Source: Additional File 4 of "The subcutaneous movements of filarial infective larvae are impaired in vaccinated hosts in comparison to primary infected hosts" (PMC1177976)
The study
The authors film infective larvae (L3) of the filarial nematode Litomosoides sigmodontis in tissue from BALB/c mice, either primary-infected or vaccinated beforehand with three inoculations of irradiated larvae, to ask whether vaccination affects how larvae move. Mice received 200 larvae under the skin of the right lumbar region and were killed 6 hours later. Slices of subcutaneous tissue about 50 µm thick, cut around the inoculation site, were mounted in a drop of RPMI 1640 medium.

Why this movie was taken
It is a high-magnification recording of the head region of one infective larva in subcutaneous tissue from a vaccinated mouse. Single panel, transmitted light, no fluorescent marker; colours report no label. Stated magnification × 500; no scale bar or clock. Recording was at 25 frames per second; whether the file's 312 frames keep that rate is not stated. Nothing in the frames labels the head, tail or host cells.

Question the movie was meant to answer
How, if at all, do the larva and its head move within the tissue, and what does the material around it look like?

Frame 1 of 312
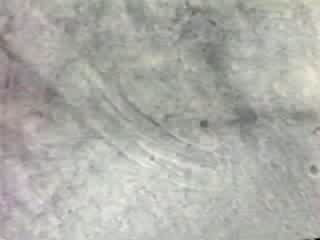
The system is a filarial L3 caught early in its journey, still in the loose subcutaneous tissue where it was injected six hours earlier. In nematodes generally, a flexible cuticle encloses a pressurised body cavity, and longitudinal muscles working against that pressure bend the body. With no circular muscles, the larva advances by passing bends backward against its surroundings, while the head probes for a path between collagen fibres and host cells. In a vaccinated host, antibodies and recruited leukocytes, notably eosinophils, could bind the cuticle or make the matrix harder to cross. The movie asks whether the head and body still move here, and whether the surrounding material yields or holds.

Here the larva probably lies as the gently curved band bounded by long, roughly parallel edges, with finer lines inside that may be the oesophagus or gut, or cuticle seen at another depth. It seems to fade into the tissue at the end taken provisionally as the head, although aligned collagen fibres could account for some of these lines. The surrounding tissue is granular and fibrous, with a few small dark bodies that cannot be identified as leukocytes without stain. The body is bent but not tightly coiled; one frame cannot tell active bending from rest.

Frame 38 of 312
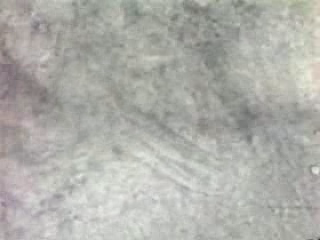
The larva is alive and actively bending. The band is bowed at first, straightens by about frame 7, bows again by 16, swings past straight at 25 and is bowed once more by 33. Both edges shift together and the larger, more distant dark body stays put, so this is the larva's own flexing rather than stage drift. Longitudinal muscles on opposite sides probably shorten alternately against the pressurised body cavity.

The body rocks like a seesaw: as the end taken as the head swings toward the small dark body, the middle bulges the other way. A granule on or beside the body is carried across by about a quarter of the body width with each stroke, but it does not travel steadily along it, so the larva is flexing in place.

Tissue beside the middle of the body, and slightly the small dark body, is tugged to and fro with the strokes by a small fraction of a body width, so the matrix is mechanically coupled to the larva and springs back. Whether it grips the larva is unresolved, and vaccination cannot be blamed without the control. From about frame 35 tissue and body blur together, so the fainter outline reflects refocusing, not arrest.

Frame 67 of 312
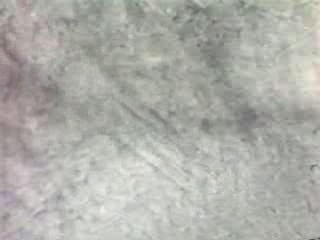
The larva makes one smaller stroke and then holds the bend. Its presumed body is swung back at about frame 45, straightens the picture of a full reversal by bowing again between 48 and 53, keeps nearly that bow until about frame 65 with only a slight easing near 58, and is starting to swing away by 67. Longitudinal muscles on one side are probably staying shortened for roughly half a second if the file keeps the recorded rate. The stroke is weaker than the earlier ones, although the focus was still settling until about frame 48, so the comparison is tentative.

Neither the body nor the neighbouring dark tissue bodies advance, so the larva gains no visible ground. A pause between strokes, resistance from the matrix, or antibodies and cells hindering the larva could each explain the hold, and the frames do not choose among them. The matrix shows no opening ahead of the larva and no identifiable layer of cells gathering on its cuticle. A rounded pale profile farther back lies in line with the larva's edges, so it may be more of the body, out of focus.

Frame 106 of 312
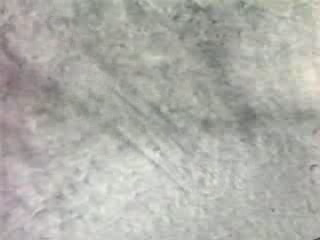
The larva bends strongly again, so the held bow before this was a pause rather than arrest. Its presumed body has swung past straight by about frame 71, bows by 80 as the end near the granular tissue moves toward the small dark body, and holds that bow until about 90. It then unbends quickly through 91 to 93, rests at an intermediate posture for about ten frames, and swings fully back by 104 to 106. The larger dark tissue body holds its place, so this is not stage drift. Longitudinal muscles on one side probably shorten and stay shortened, then relax as the opposite side and the pressurised cuticle restore the shape.

The body returns to almost the same track, with no net advance. The stroke therefore probes or pushes sideways without producing forward travel. The longer edges by frame 106 belong to the swung-back posture, as at frame 71, and are not growth or sliding. Granular texture beyond the swinging end changes slightly, as if the tissue is being nudged, but no path opens and no cell coat is identifiable.

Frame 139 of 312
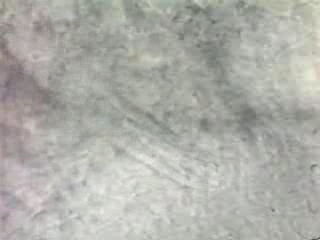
The larva makes two strokes here, returning between them, so its bending is repeated rather than a single response. It lies almost straight through frame 111, is bowed by frame 117 with its end swung toward the small dark body, and is nearly straight again by 123. It then bends back more gradually through frames 128 to 139. One set of longitudinal muscles is probably shortening, with the opposing set and cuticle recoil resetting the body.

In the bent positions, the swinging end shows a short curved outline, as a blunt tip would. That fits the head sweeping sideways to probe, although the end is still not proven to be the head. It comes back to the same place, so the larva still gains no clear ground.

Faint arcs beyond the tip and shading in the tissue behind the visible body change with the bends, while the dark bodies to the side stay put. The larva may be pushing and tugging attached matrix locally, but a focal shift could contribute.

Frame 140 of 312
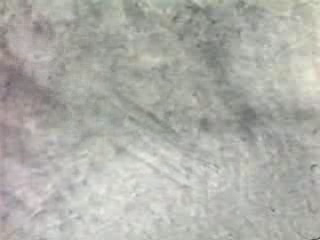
The larva reaches the end of its slow bend and begins to reverse. Over this single step, about 40 ms at the recording rate, both edges of the middle of its presumed body shift together toward the small dark body by about 3% of the body width, and their spacing does not change. The dark tissue bodies stay in place, so the shift belongs to the larva. The longitudinal muscles that made the bow are probably starting to relax, with cuticle recoil helping.

The short curved outline at the swinging end becomes fainter and less hooked, but that end itself has hardly moved, so the change in outline is not secure evidence of the tip turning. It also makes the earlier reading of that curve as a blunt tip more tentative.

The fibrous, granular tissue farther back along the body shows no displacement beyond this that would suggest host cells moving.

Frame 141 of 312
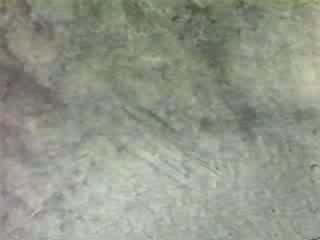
The larva keeps unbending. Both edges of the middle of its presumed body shift again toward the small dark body, by about 5% of the body width in this step, and remain the same distance apart, as a stiff tube moving sideways would. The larva has not moved along its track, and the dark bodies in the surrounding tissue hold their places. The bending muscles are probably relaxing while the opposite set or the pressurised cuticle brings the body back, as in the earlier returns.

The short curve at the swinging end now looks like a straighter oblique line, and the lower edge breaks up. The whole picture darkens for a moment here, so these finer changes may simply be drawn differently and carry little biological weight.

The straighter line further weakens the reading of that curve as a blunt tip, since it could equally be a cuticle edge or a fibre. No gap opens ahead of the larva, and no host cell visibly approaches or attaches.

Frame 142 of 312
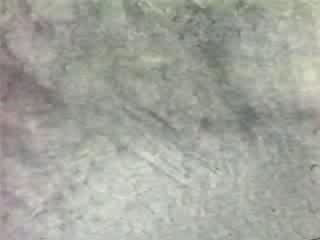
The larva's return slows but does not stop: the middle of its presumed body shifts only another 1 to 2% of its width toward the small dark body, close to the limit of what can be seen in one step, while the tissue around it stays put. Small steps in the same direction since frame 139 fit one continuous unbending better than a held contraction. The lower edge, broken up a moment ago, is again a nearly continuous line, so that break-up was probably compression rather than anything the muscles did.

The fine oblique line at the swinging end remains, without a clear blunt tip. That end lies ahead of the pivot of the rocking movement and has barely shifted.

The largest change is in the dark tissue away from the larva, but its outline stays the same while tone shifts across the whole picture. This is a brightness change in the recording, and gives no evidence of host cells arriving or matrix yielding.

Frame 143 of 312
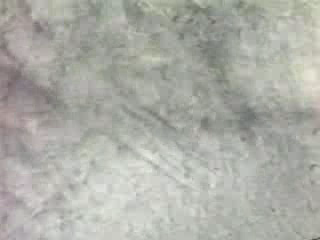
The larva is unbending. The middle of its presumed body shifts a little more toward the small dark body, and since frame 139 it has moved about a tenth of the body width in one direction, while control tissue away from the larva has not moved. The lower edge now runs as a straighter, more continuous line past the granule, as at the end of earlier returns. The longitudinal muscles that held the bow are probably relaxing, with the opposite side or cuticle recoil doing the rest. At the recorded rate these four steps take about 0.16 seconds.

The oblique line at the swinging end has nearly vanished, which leaves the tip without a reliable outline; picture texture is still recovering from the brief darkening, so this loss need not mean the tip moved. The dark tissue to the side changes in tone but not in position, giving no sign that host cells are moving.

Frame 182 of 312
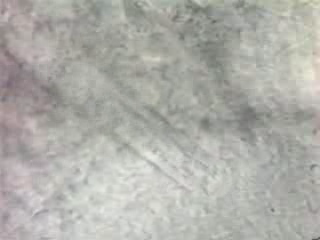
The larva completes the unbending under way at frame 143, then makes two more sideways strokes. Its presumed body is swung back by 145 to 149, bows by about 155 with the end moving toward the small dark body, and is back by 161. It bows once more by about 170, softens at 175 and is swung back again by 178 to 181. Opposing longitudinal muscles and cuticle recoil probably drive these reversals. At the recorded rate the cycles here take roughly 0.6 to 0.7 seconds.

The larva gains no ground, ending on almost the same track. Farther back, the edge beside a rounded pale area changes course with the bends: a longer stretch of body flexes, and its middle moves opposite to the tip, pivoting just behind it, instead of passing a clear wave along the visible length.

Fine arcs beyond the swinging end shift with the strokes while tissue farther out stays still, consistent with matrix locally pushed and pulled by the tip. The distant dark tissue bodies stay put, and no cell coat can be identified on the cuticle.

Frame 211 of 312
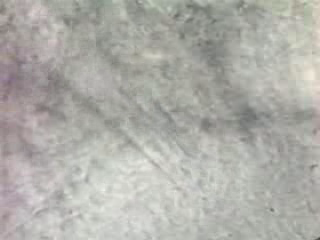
The larva makes two more sideways strokes and ends in a wide swing back. Its presumed body bows by frame 187, is back near straight by 192 and rests there until about 200, bows again by 205, and by 211 has swung to a steeper line away from the small dark body. That swing goes farther than the last few returns and at least matches the widest earlier ones, near frames 25 and 71. Longitudinal muscles on the opposite side are probably pulling it past straight, with cuticle recoil helping only early on.

In both bowed positions the edges close around a rounded end, which restores some confidence in the blunt-tip reading, though not proof that it is the head. That end is lost again by 211, so slight withdrawal and a tilt out of focus remain equally possible. No forward gain is visible.

By 211 the lower edge continues backward along the rounded pale area, which may therefore be out-of-focus larval body rather than separate tissue. The more distant dark bodies stay put, so the sweeps disturb only nearby material and open no path.

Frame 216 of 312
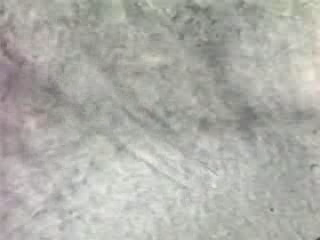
The larva holds its swung-back posture briefly, then reverses into another bend toward the small dark body. Its presumed edges keep their steep line through frame 213, begin to turn at 214, and by 216 the front stretch runs at a shallower angle while the part behind stays steeper, leaving a bow between them. If the file plays at the recorded rate, the turn takes roughly a tenth of a second, fast enough for active shortening of longitudinal muscle on one side, with cuticle recoil probably helping early on.

The rounded pale area changes outline with this stroke, and its borders lead into the front stretch, which strengthens the reading that it is out-of-focus larval body. A short oblique line also reappears near the swinging end, so the tip's loss at 211 was more likely tilt or focus than lasting withdrawal. The dark tissue bodies stay put, and the larva gains no clear ground.

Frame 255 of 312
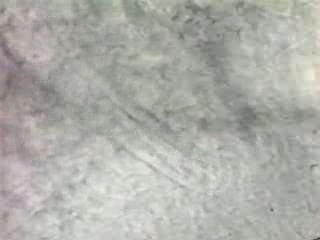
The larva keeps rocking, with wide reversals past straight as a regular part of its movement. Its presumed body is moderately bowed toward the small dark body from about frame 217 to 223, swings to a steep, straight line by 229, eases back through 235, bows fully by about 240 and holds that for several frames, swings away again by 249 and is bending back by 255. Opposing longitudinal muscles probably take turns shortening. At the recorded rate, a cycle has typically lasted about 0.7 seconds so far, longer when a posture is held.

Farther back, the rounded pale area changes with each stroke: its upper border runs into the larva's upper edge in the bows, while its lower border darkens in the swings away. This coupling further supports reading it as out-of-focus larval body.

The bends stay shallow: the middle of the visible body moves sideways by only about a quarter of the body width. Fine arcs beyond the tip shift with the strokes and may be strained matrix fibres. The larva returns to the same track without advance, and the more distant dark bodies stay put.

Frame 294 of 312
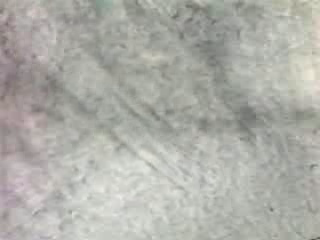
The larva continues its side-to-side cycle, holds the swung-back posture a little longer, and is bending again as this stretch ends. Its front stretch is bowed at about frames 258 to 260, swings away from the small dark body by 264 to 268, bows toward it with a rounded end by 275 and holds that until about 280, and is swung away again from about 283 to 290. Swings away near 249, 265 and 287 fit the earlier cycle of about 0.7 seconds, with this last one lengthened by a pause. By 294 the middle of the body is already about halfway back to the bow, although the front still looks steep. The longitudinal muscles were probably held on one side for about 0.3 seconds, then began to reverse.

At 287 both borders of the pale area run into the larva's edges as one band, so it is very probably larval body.

Tissue beyond the tip shifts at 268 too, consistent with tugged matrix fibres. The more distant dark bodies stay put, and the larva gains no clear ground.

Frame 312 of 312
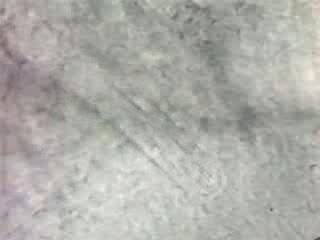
The larva completes the stroke that was under way by frame 294, so its brief hold was a pause, not arrest. Its front stretch is bowed toward the small dark body with a rounded end by frame 297 and stays so until 301. It then unbends in about two frames, 301 to 303, makes a small partial re-bend through 304 to 307, and swings fully back to the steep line by 312. At the recorded rate, this bend took roughly 0.28 seconds from about frame 290 and the first part of the return only about 0.08. Relaxation of the bending muscles, cuticle recoil and the opposite longitudinal muscles probably act together in that quick return.

Farther back, the pale stretch loses its borders in the bow and regains them by 312, again moving with the strokes. Curved ripples beyond the tip shift with the movement, consistent with locally strained matrix.

The movie ends with the larva rocking its presumed head through shallow but repeated bends on the same track. No cell coat is identifiable, and without the primary-infected control, this lack of progress cannot be attributed to vaccination.

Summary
A nematode larva bends by shortening longitudinal muscles on one side against a pressurised body cavity and flexible cuticle; the opposite muscles and elastic recoil reset it. To travel, it must push backward on its surroundings. Here the larva rocks its presumed head from side to side without gaining ground. If the file keeps 25 frames per second, the movie lasts about 12.5 s. Bending runs through all of it, with a typical cycle of about 0.7 s (14 to 36 frames between swings, longer when a posture is held). The larva bows at frames 16 and 33, swings past straight at 25, 71, 212 and 229, and pauses at times in a bow (about 53–65, 80–90) or swung back (283–290). It unbends steadily from 139 to 145. The middle of the visible body moves sideways by only about a quarter of the body width, while the tip moves less and in the opposite direction, pivoting roughly one body width behind the end. The pale stretch behind moves with the strokes and is very probably out-of-focus body.

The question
The movie answers partly. The larva is alive and its presumed head oscillates repeatedly but shallowly. Matched postures from frame 71 to 312 superimpose to within a few percent of a body width along the axis, so it makes no detectable forward progress. The head remains unproven: a rounded end appears in some bows (206, 275, 297) and is lost in other postures. The material around it is granular and fibrous. Tissue within about one body width of the middle of the larva is tugged with each stroke, by roughly 5% of the body width, and springs back; tissue well ahead of the tip and the larger dark body stay still. No path opens. No cell coat is identifiable, but unstained, compressed images cannot exclude one. In the same study's companion clips, another larva in subcutaneous tissue makes much larger S-shaped bends, and a vaccinated-mouse larva is described as lacking head oscillations. This larva resembles neither fully. In other imaging of mouse skin, larvae spent most of their time probing with negligible progress between bursts [PMC6603047], so 12.5 s without advance need not mean hindrance. One movie cannot show whether vaccination affects movement.

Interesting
1. The larva bends without advancing, and its visible stretch rocks as a standing bend: middle and tip move in opposite directions with no measurable delay. Without a wave passing backward, little thrust is expected. The pattern is fairly sure for this short stretch; the rest of the body is unseen, and whether the matrix or the host response causes it is open. Filming whole larvae and tracing the midline in primary-infected and vaccinated tissue, and in gels of graded stiffness, would test this.

2. The larva holds postures at either extreme for about 0.2 to 0.5 s, then often reverses within a few frames. Bending and returning show no consistent difference in speed. This could be neuromuscular pausing or loading against tethered tissue. Confidence is moderate, because compression may sharpen some transitions. High-speed filming in tissue and free in medium would distinguish these.

3. Nearby matrix moves with each stroke and recovers, and arcs beyond the tip shift with it, while more distant landmarks in the same focus stay still. The larva probably strains elastic, attached matrix locally. Confidence is moderate; what attaches it is not visible. Collagen imaging with displacement tracking would test it, as would collagenase treatment.

